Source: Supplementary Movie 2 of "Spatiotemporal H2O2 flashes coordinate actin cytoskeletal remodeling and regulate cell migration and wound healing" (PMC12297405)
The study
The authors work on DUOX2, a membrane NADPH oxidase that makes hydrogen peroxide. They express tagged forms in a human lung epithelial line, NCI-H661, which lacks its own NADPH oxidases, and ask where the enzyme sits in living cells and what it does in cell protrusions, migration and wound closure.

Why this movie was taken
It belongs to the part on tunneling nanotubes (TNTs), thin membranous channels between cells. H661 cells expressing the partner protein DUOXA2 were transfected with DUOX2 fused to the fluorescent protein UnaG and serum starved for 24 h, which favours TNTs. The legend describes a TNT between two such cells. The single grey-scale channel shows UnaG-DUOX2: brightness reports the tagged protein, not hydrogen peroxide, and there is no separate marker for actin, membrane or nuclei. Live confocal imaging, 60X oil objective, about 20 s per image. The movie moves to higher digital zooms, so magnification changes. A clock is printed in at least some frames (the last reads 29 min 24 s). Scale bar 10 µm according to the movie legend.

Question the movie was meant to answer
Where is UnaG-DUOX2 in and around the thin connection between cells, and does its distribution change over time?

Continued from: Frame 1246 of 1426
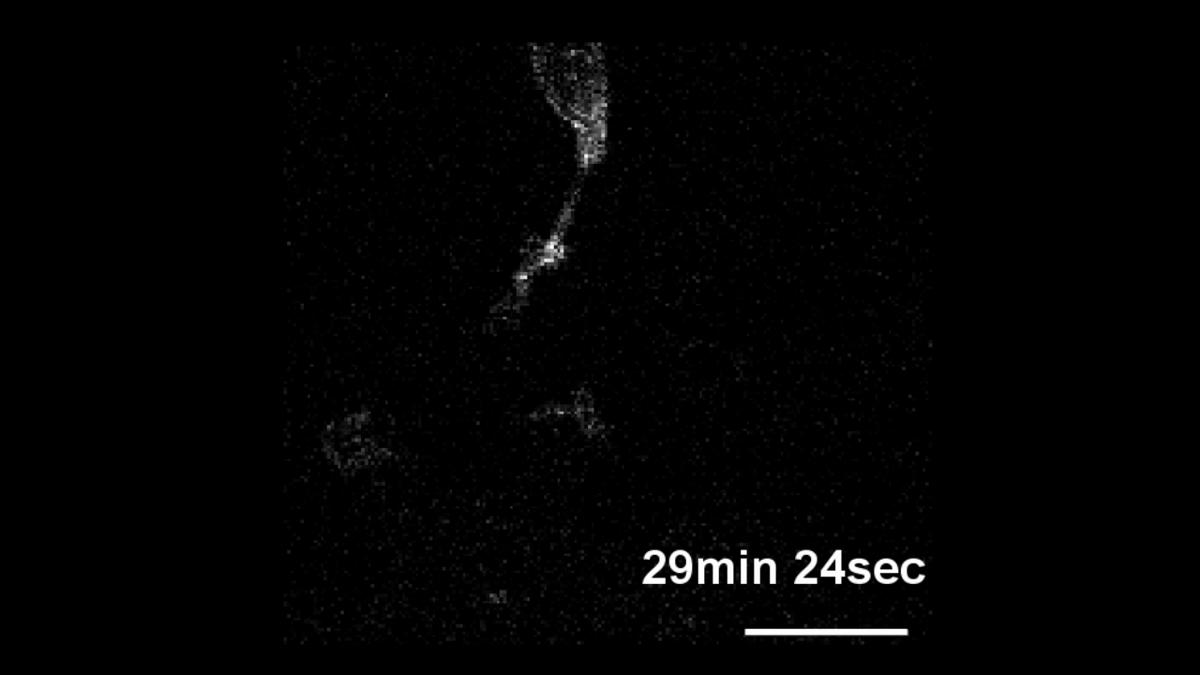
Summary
DUOX2 travels with the membrane of a protrusion that repeatedly reaches a neighbour's edge, lets go and retracts. The movie shows one event three times at increasing zoom, so the three sets of attempts are not independent. The overview's scale bar disagrees about twofold with the other two. Membrane lines are about 0.3 µm wide by the close-up bars but 0.15-0.2 µm by the overview's, at or below the usual confocal limit, so the overview distances are probably about half the true ones.

At 0 min UnaG-DUOX2 lines the process of the upper cell and is brightest in its ruffled tip, which already lies at the edge of a very faint lamella spread by the lower cell. By 2.5 min a shaft swelling drains as a side fan grows. At about 5.5 min the fan meets a ruffle on the lamella's margin, then loosens. The tip works beside a pair of DUOX2-positive bodies on the lamella until about 18-19 min, retracts by 23 min and extends again at 26-34 min. A bulge moves toward the cell at 38-42 min, a tip bead recoils at 46 min leaving a fragment behind, and a fan reopens by 1 h 6 min. Actin assembly, adhesion loss and cortical tension probably drive this cycle. The lower cell keeps most enzyme centrally and in an ER-like network.

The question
The movie answers this partly. UnaG-DUOX2 occupies the whole visible process: both margins of the shaft, the rims of bulges, and most brightly the tip (frames 1 and 952), consistent with plasma membrane. Its distribution changes as tip, bulges and fans remodel (frames 967-1246), and it stays on the process through retraction. Tip brightness may reflect folded membrane rather than enrichment.

Contact between the cells is likely (frame 1009, and the strands reaching the bodies at 16-18 min), because the neighbouring ruffle belongs to a sheet continuous with the lower cell. An open nanotube is not demonstrated: adhesion, overlap and fusion look alike with one label. Grains and beads occur in the process, but at one image every 18 s none can be followed from one cell into the other. Actin, membrane and second-cell markers would be needed.

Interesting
1. The process stores and moves material in bulges: one drains into a fan by 2.5 min, another moves rearward at 38-42 min. Bulges may be reserves of membrane and cytoplasm for the next extension. I am moderately sure. Membrane and cytosolic markers with photoactivation would follow the flow; actin and myosin inhibitors would test the drive.

2. Rimmed compartments in the lower cell swell over about an hour. They could be ER dilated by enzyme retained because DUOX2 exceeds the available DUOXA2. I am moderately sure for the small ones, not for the large, possibly nuclear, areas. Test with ER-lumen and nuclear markers while varying the DUOX2:DUOXA2 ratio.

3. The paired bodies, present before the contact, move from the edge of the lower cell's lamella to the rim of its ER network between about 20 and 35 min. Retrograde flow carrying membrane shed earlier by the process would explain this, and would be a way to hand over oxidase without a tube. Confidence is low. Differently labelled cells, correlative electron microscopy and a local hydrogen peroxide sensor would test origin, uptake and activity.

